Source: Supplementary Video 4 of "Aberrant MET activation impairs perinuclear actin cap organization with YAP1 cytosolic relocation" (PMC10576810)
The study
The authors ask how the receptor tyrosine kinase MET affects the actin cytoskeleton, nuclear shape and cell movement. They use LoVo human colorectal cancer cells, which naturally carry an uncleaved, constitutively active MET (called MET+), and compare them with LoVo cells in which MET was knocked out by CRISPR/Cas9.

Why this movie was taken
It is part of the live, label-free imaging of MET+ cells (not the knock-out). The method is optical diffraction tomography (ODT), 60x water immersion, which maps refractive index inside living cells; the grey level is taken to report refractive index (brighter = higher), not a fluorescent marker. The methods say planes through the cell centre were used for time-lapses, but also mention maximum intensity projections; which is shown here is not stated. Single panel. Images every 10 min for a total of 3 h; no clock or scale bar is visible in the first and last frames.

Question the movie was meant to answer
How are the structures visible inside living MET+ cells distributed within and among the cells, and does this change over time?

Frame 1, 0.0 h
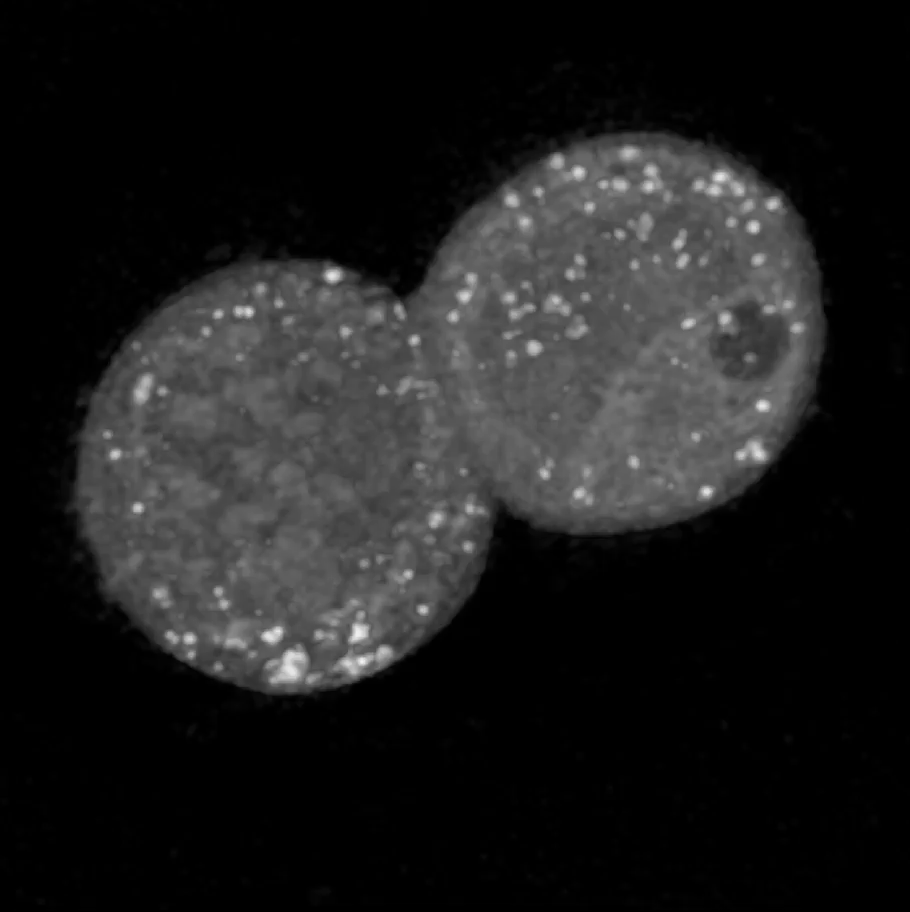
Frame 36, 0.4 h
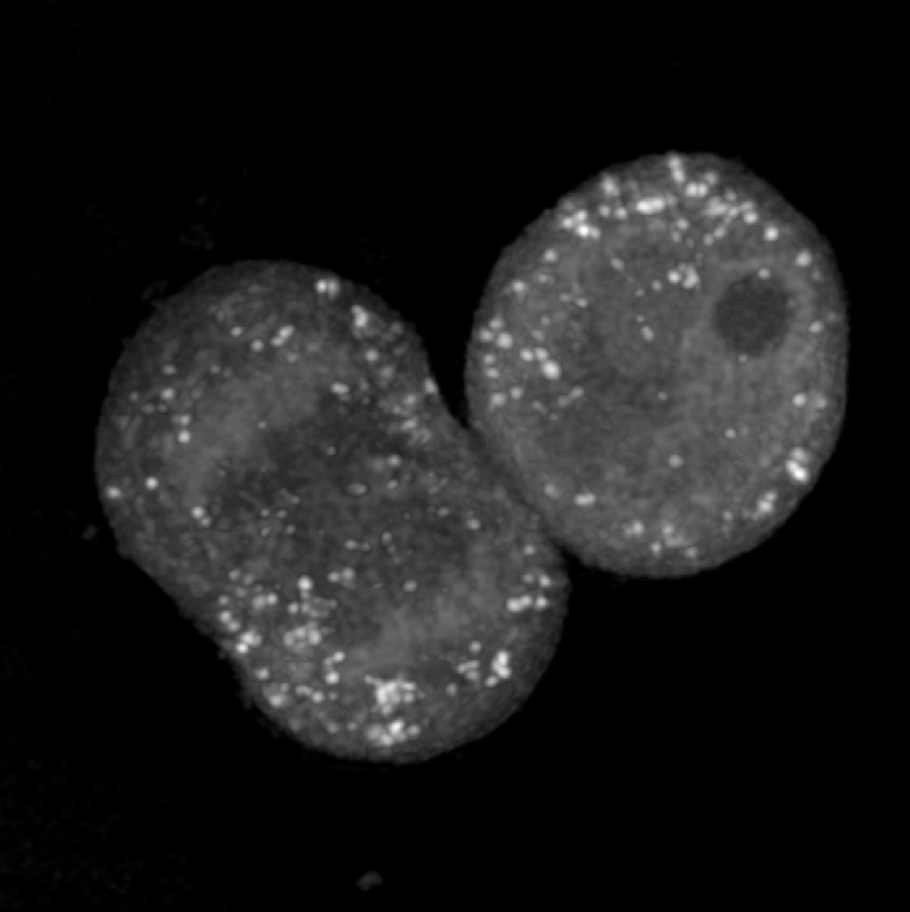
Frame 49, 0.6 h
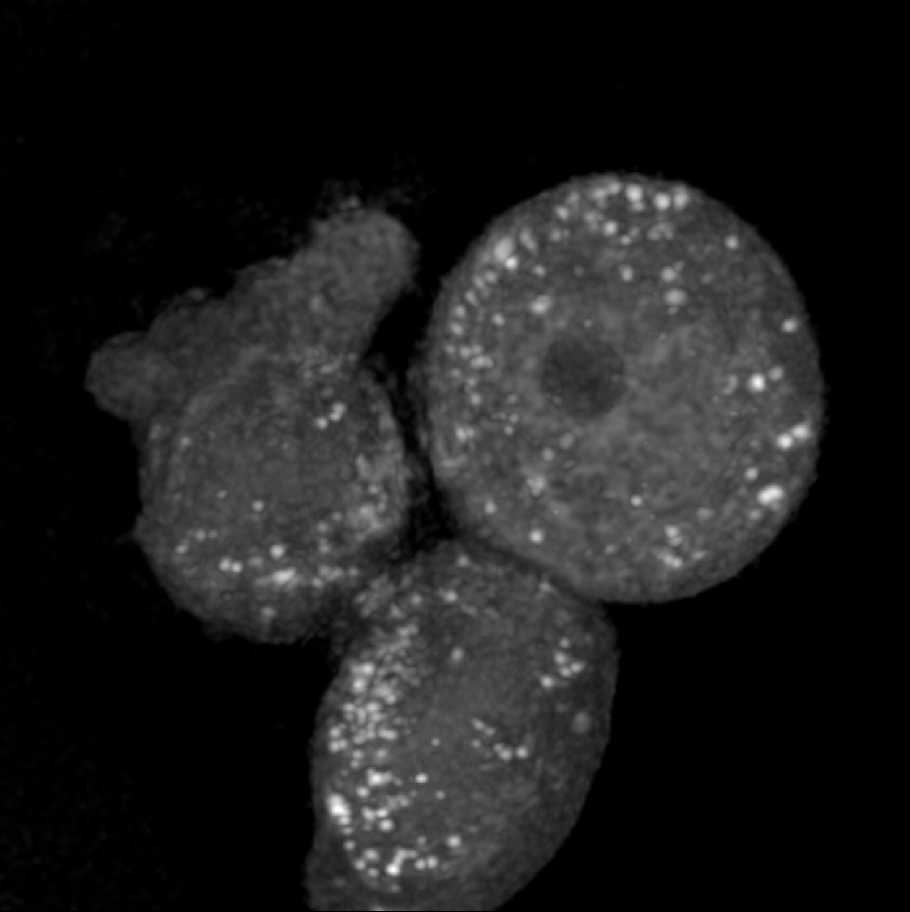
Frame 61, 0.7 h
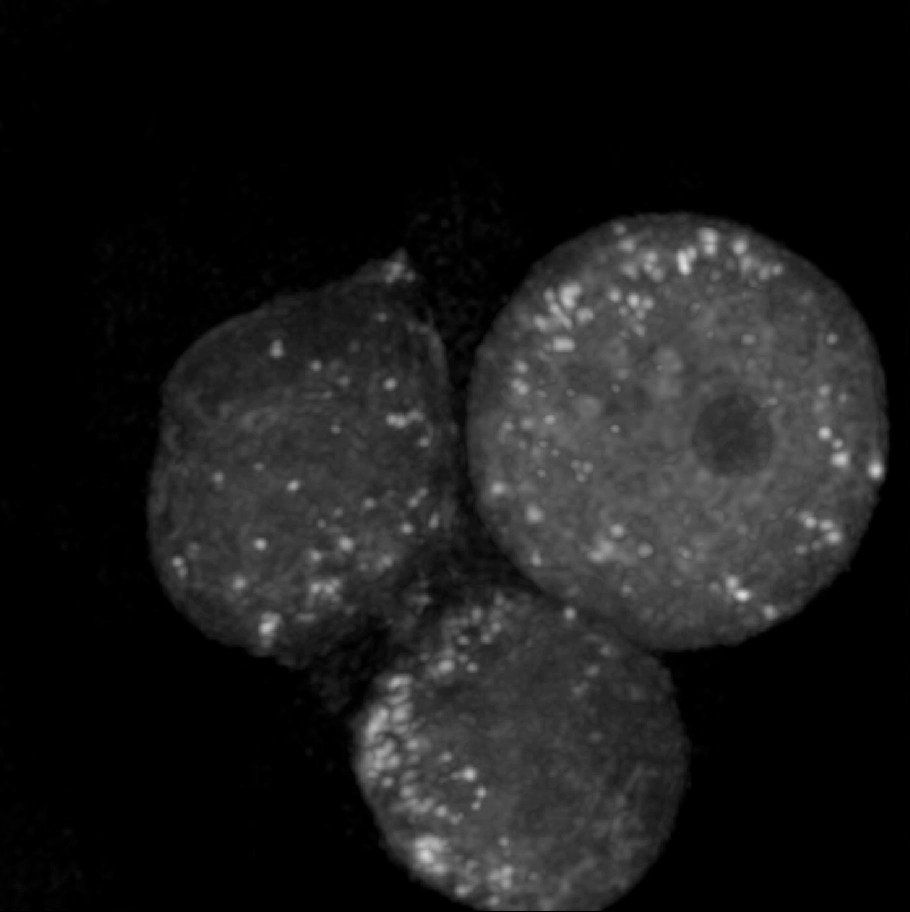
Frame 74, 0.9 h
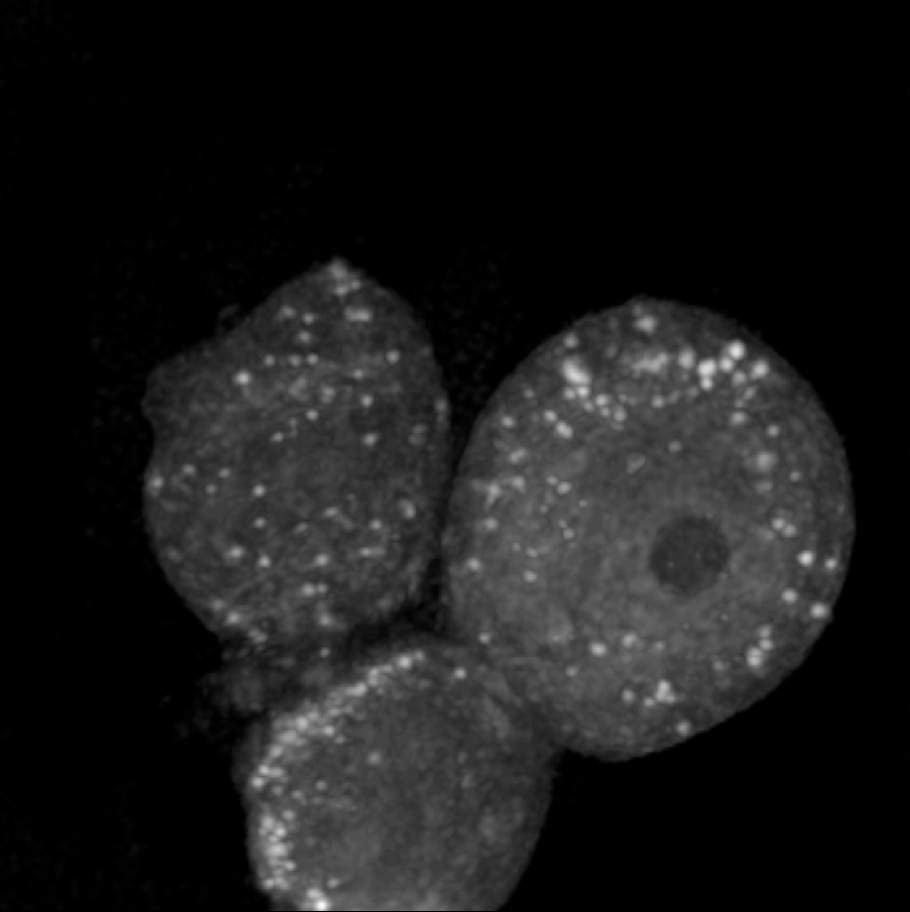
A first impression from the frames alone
A granule clump seems to keep its place through mitosis and become one daughter's flank patch. Seen: the clump lies at one edge of the round mitotic cell at 0.0 and 0.3 h, falls mainly into one lobe at 0.4 h, and matches a dense flank patch in that daughter from 0.6 to 1.4 h. The sister's granules stay scattered and later form a looser cap. Known: mitotic cytoplasm is usually stirred and organelles are often dispersed before partitioning. Inference: the clump may be tethered to the cortex, or to one spindle pole, so that an interphase-like asymmetry passes to one daughter. The earlier notes report unequal clump inheritance; the possible continuity of one cluster from before metaphase to about an hour after cleavage is the further point. Individual granules cannot be followed at 10 min steps.

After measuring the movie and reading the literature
Clumped granules split unevenly in two cell divisions
In the two of four filmed divisions where granules were clumped at one edge beforehand, one daughter at first held more of them (about 60:40 in the MET+ cell, with the lead lost within about 40 minutes, and over 90% of the bright signal in a MET knock-out cell), but whether the clump was held in place is untested.

The test this claim most needs, following the clump through division, came out against it or undecided: template matching fails from frame 30 to 42 and is weak from 42 to 55. There are no markers and no 3D data, so cause is untested.

What is seen: in one MET+ cell a granule clump sits at the lower edge in the first two distinct images, with the same large blobs. Granules elsewhere match at least as well, so the pattern as a whole is slow to mix over that step. When two chromosome plates are visible the clump has loosened, though a bright piece remains in the lower lobe. The early daughters differ: 67 v 45 spots, then 78 v 46. About the same share lay on that side beforehand (59% of spots). But the lead does not last in the measurement: by summed spot signal the lower daughter has 39% at frame 80 and 36-49% later. By then she is partly out of frame, so this may be cropping, focus or real change.

Her flank patch is non-uniform at frames 55-117, marginally at the last. Its angle to the sister differs from the earlier clump's, and the sister later forms her own cap. Kept place is thus not shown, and rebuilding after division is about as likely. Pole attachment is not excluded: one blob lies near the division axis, the larger one at frame 30 well off it.

Counting divisions: an edge clump was present in 2 of 4, and both gave more to one daughter. The second case is a MET knock-out cell, where a clump stays near the edge over about ten images (R 0.77-0.90), spreading and turning up to 50 degrees. One daughter then holds 92-97% of bright excess, though only about twice the spots, and the clump scatters. The two divisions without a clear clump were also uneven by bright pixels: 3502 v 5262 in MET+ (57 v 51 spots) and 39 v 194 in KO, on few granules. The MET+ headline split is therefore no larger than that of an unclumped neighbour.

The paper describes asymmetric inheritance of a dark disc in this movie, not these granules. The nearest paper, on T-cell lytic granules, explains uneven splits by chance position about the furrow.

My view: position-set inheritance is the simplest account (about 0.6), from two clump-bearing divisions only. What remains is a single striking KO example. Fast volumes with lysosome, lipid and centrosome markers over many divisions would decide.

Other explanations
1. Spindle-pole tether (aggresome-like). For: at 42 the main blob lies about 18 deg off the division axis, behind the lower plate; at 30 the second blob is about 31-36 deg off the plate normal (30-35 deg). Against: the larger blob at 30 is about 59-64 deg off (arithmetic). No centrosome marker: not excluded. About 0.12. 
2. Cortical tether. For: pattern held over one step; KO clump stays at the edge over about 10 images, R 0.77-0.90. Against: other granules match as well; MET+ clump loosens and shifts; KO clump spreads into two pieces, turns by up to 50 deg and scatters in the daughter (R 0.14-0.49 in most later frames). About 0.12. 
3. Flank patch rebuilt after division rather than kept. For: loosening at 42, shift of angle, sister forms its own cap by 92, and long-lasting one-sided clustering also seen in the undivided right cell (R 0.10-0.29) and the left daughter later (R about 0.4-0.6). Against: some clustered pieces persist at 42. Compatible with the best explanation; about 0.5. 
4. Projection, focus or cropping makes part of the imbalance. For: spot number and vacuole content of the right cell change between 12 and 30 (76 to 54 spots); lead reverses at 80 as the cell is cropped. Against: cannot readily give the KO split. About 0.15 for MET+. 
5. MET effect: the stronger of 2 clump cases is in the knock-out. n=1 each, so no comparison of rates. Under 0.05.

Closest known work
Nearest: PMC7867409 (opened in passages): lytic granules divide unevenly in human T cells by chance position on either side of the furrow. Same principle, with markers and many cells; differs in cell type and in lacking a pre-formed edge clump. Left as new here: only single unlabelled examples of an edge clump before division. 
PMC8414588 (opened, review): lysosomes disperse in early mitosis and recluster in telophase; cites ordered yet imprecise partitioning. 
PMC1750924 (opened): an aggresome stays at one spindle pole and goes to one daughter; a single inclusion, tied to a centrosome by markers. 
PMC8836802 (opened): asymmetric lysosome inheritance in human neural stem cells. 
PMC7671523 (opened): uneven inheritance of nanoparticles. 
PMC11076292 (opened): actin tails mix mitochondria in metaphase; contrast, other organelle. 
PMC12829991 (opened): cytoplasm partition noise in colon cancer lines.

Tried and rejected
Clump matching 30->42 and 42->55 failed to establish identity. Watershed split the cropped lower daughter at frames 80-105, so hand-drawn ellipses were used. Plate angle unusable at frame 12. Plain binomial test not used, as granules cluster. My earlier statements that the second MET+ division was nearly even and that the pole link was disfavoured are withdrawn: the first holds for spots only, the second for one blob only. Not run: a full geometry test in the KO and in the two second divisions; any test with markers or in 3D.

